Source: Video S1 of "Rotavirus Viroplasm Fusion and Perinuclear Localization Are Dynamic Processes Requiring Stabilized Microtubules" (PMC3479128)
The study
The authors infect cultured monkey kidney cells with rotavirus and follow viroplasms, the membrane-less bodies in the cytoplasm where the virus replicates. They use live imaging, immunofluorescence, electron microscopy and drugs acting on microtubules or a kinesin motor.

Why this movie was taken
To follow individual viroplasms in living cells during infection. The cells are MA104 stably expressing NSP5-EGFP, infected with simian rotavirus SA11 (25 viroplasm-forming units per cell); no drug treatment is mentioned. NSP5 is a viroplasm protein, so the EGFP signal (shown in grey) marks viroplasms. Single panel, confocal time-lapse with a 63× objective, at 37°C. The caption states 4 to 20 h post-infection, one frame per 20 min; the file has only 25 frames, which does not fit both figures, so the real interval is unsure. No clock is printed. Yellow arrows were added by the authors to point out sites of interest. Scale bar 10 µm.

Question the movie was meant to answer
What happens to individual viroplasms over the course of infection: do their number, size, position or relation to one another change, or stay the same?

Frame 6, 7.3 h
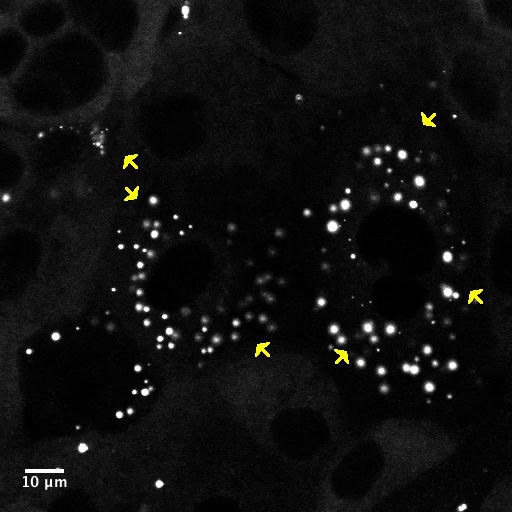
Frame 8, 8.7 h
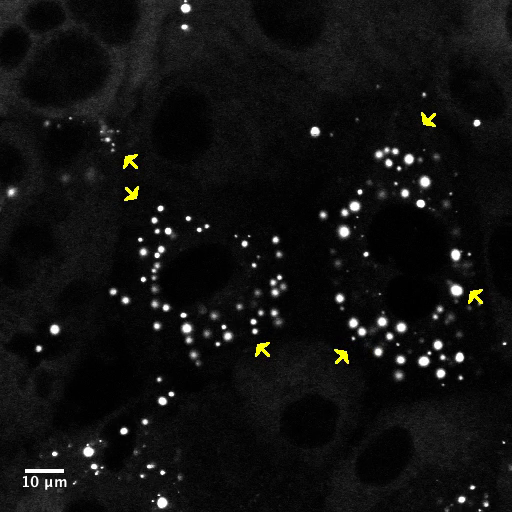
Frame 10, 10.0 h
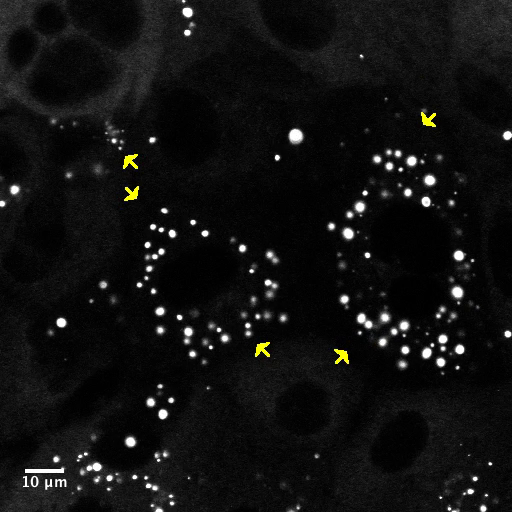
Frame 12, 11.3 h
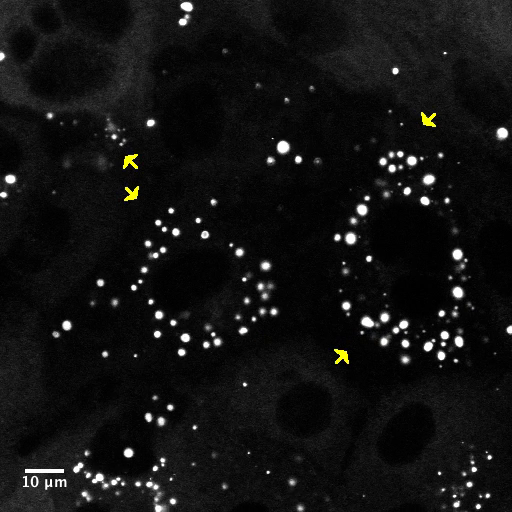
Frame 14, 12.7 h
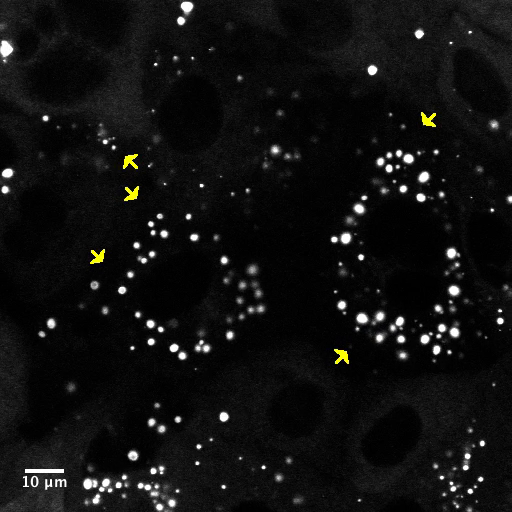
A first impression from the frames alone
A small viroplasm is drawn in, docks, and rolls one way around its partner for hours without fusing. Frames: the satellite keeps a centre distance of roughly 6-8 µm until 6.7 h. It closes smoothly to about 3 µm by 12 h, then creeps to about 2.5 µm by 20 h. Over the same time its bearing turns almost steadily in one direction, by roughly 70-80 degrees between 8 and 20 h (my estimate by eye). The notes record only that it stays unmerged. Inference: a decelerating approach and a one-way turn do not look like free diffusion of two droplets. They fit a tether, a shared membrane sheet, slow cytoplasmic shear, or a pull along a curved track. The rotation argues against a fixed, glued contact, while the lack of fusion argues for a layer between them.

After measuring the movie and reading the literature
Small viroplasm drifts inward beside a larger one
In one virus-infected cell a small virus factory drifts inward, slows and settles beside a larger one; its turn around the larger one comes with the approach, fades as the approach ends, and is not rolling at a fixed contact distance.

What the claim needs and did not get: a marker for contact or a separating layer, a z-stack, and tubulin or drug data in this movie do not exist. One test limits my own reading: a synthetic inward spiral looks as line-like as the data from frame 11 on, so a straight path is a description, not proof. No verified repeat was found: 1 pair, 1 cell, 1 movie.

Rotavirus viroplasms gather around the nucleus during infection and neighbours slowly merge. The first reader proposed that one small viroplasm is drawn to a large one, docks, and rolls around it for hours.

The approach and the turn are real. Distance falls from 7.5 to 2.5 µm over frames 6-25 and bearing turns from 141° to 220° over frames 8-25. The cell as a whole does not rotate, close neighbours turn only 13-22°, and none of 75 other pairs in that cell turned as far.

Rolling as described is not supported. A fixed-radius path over frames 11-25 misfits by 0.38 µm where a true roll would give 0.11. Turning fades with the approach, from 8.4 to 4.8 to 1.2 degrees per frame, so no long rolling phase follows arrival. Docking is not shown: a dip persists between the bodies, the large one is saturated, and only one plane exists. After frame 19 models cannot be told apart.

The small body does the moving. Against local neighbours it travels 8.3 µm, 6.9 of it inward, and the large one 1.9 µm; it is first of 41 bodies, and the next three were also peripheral and inward-moving. Its excess is mainly early; in frames 14-25 it ranks fifth of 55. Local deformation gives a quarter to a half of the turn. I read it as an unusually mobile case of perinuclear condensation that ends beside a neighbour, about 70%. The motor is untested here; the paper's fixed-cell drug data (Figures 7, 8) make microtubules likely.

Staying unmerged is not remarkable: the authors give 4-8 h from appearance to apparent merge and say light microscopy cannot separate packing from fusion; late viroplasms are less fluid (PMC8561643); EM of other viroplasms shows virus particles between cores.

The one candidate repeat in Video S2 was a tracking error. Figure 2 shows the same cell without marking this pair. The nearest paper is the source itself; what is left as new is the geometry of one pair. Interest low.

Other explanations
1) Inward spiral or sliding guided by L (a cage, tether or shared layer): about 12%. For: synthetic spirals fit frames 11-25 as well as a straight pass does. Against: turning stops when the approach stops; no contact resolved.
2) Fixed-radius rolling after docking, as titled: about 3% before frame 19. Circle misfit 0.38 vs 0.11 µm expected. From frame 19 untestable, with only 6° of turn.
3) Passive local shear or cell-shape change as the sole cause: about 10%; a contributor in any case. For: neighbours turn 13-22° the same way. Against: predicts 20-37° and 3.4-4.7 µm; observed 79° and 2.5 µm.
4) Whole-cell rotation or drift: <1%. Net rotation about 0°.
5) Free diffusion: about 4%. Against: 15 of 17 steps go forward along one line and S is the cell's largest mover. No diffusion simulation was run.
6) Bodies at different heights: untestable in one plane, compatible with most of the above.
7) A virion or ER layer preventing fusion: untestable here. EM of other pairs shows virus particles or ER between or around cores (Figures 3, 7, 8), so it is plausible.

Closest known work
Nearest: PMC3479128 (source, opened), which reports inward movement and slow merging in this very movie. Left as new: only the measured geometry of one unmarked pair.
PMC9973012 (opened): live rotavirus viroplasm tracking every 10 min, speed (90 tracks) and time to fusion (20 events); no pair rotation in the passages read.
PMC8561643 (opened): viroplasms fuse and are liquid-like early; at 12 h FRAP recovery is slower and shape less spherical, an ordinary reason for late neighbours not merging.
PMC11125917 (opened): review; coalescence and perinuclear location depend on microtubules, Eg5 and dynein.
PMC6692110 (opened): VP4 and VP7 layers lie outside the NSP5 core, so a gap in NSP5 signal need not be empty; fixed cells.
PMC11788481 (abstract only): simulated condensates that resist coalescence.

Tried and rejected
First centroiding jittered on the saturated body; replaced by a saturating two-body fit. Direct local affine fits over 8-25 rest on 4-6 bodies and disagree (+15.7° or +0.6°), so frame-by-frame fits are preferred. A straight exponential relaxation fits less well (0.26 µm). The line-versus-circle test was first taken as showing a straight path; the spiral control removed that. The Video S2 look-alike was a tracking error. Large automatic turns in S1 (-108°, 86°, -80°; three where a circle fits better are among the 17) were not checked by hand and could hide a real roll elsewhere. The frame interval could not be settled.

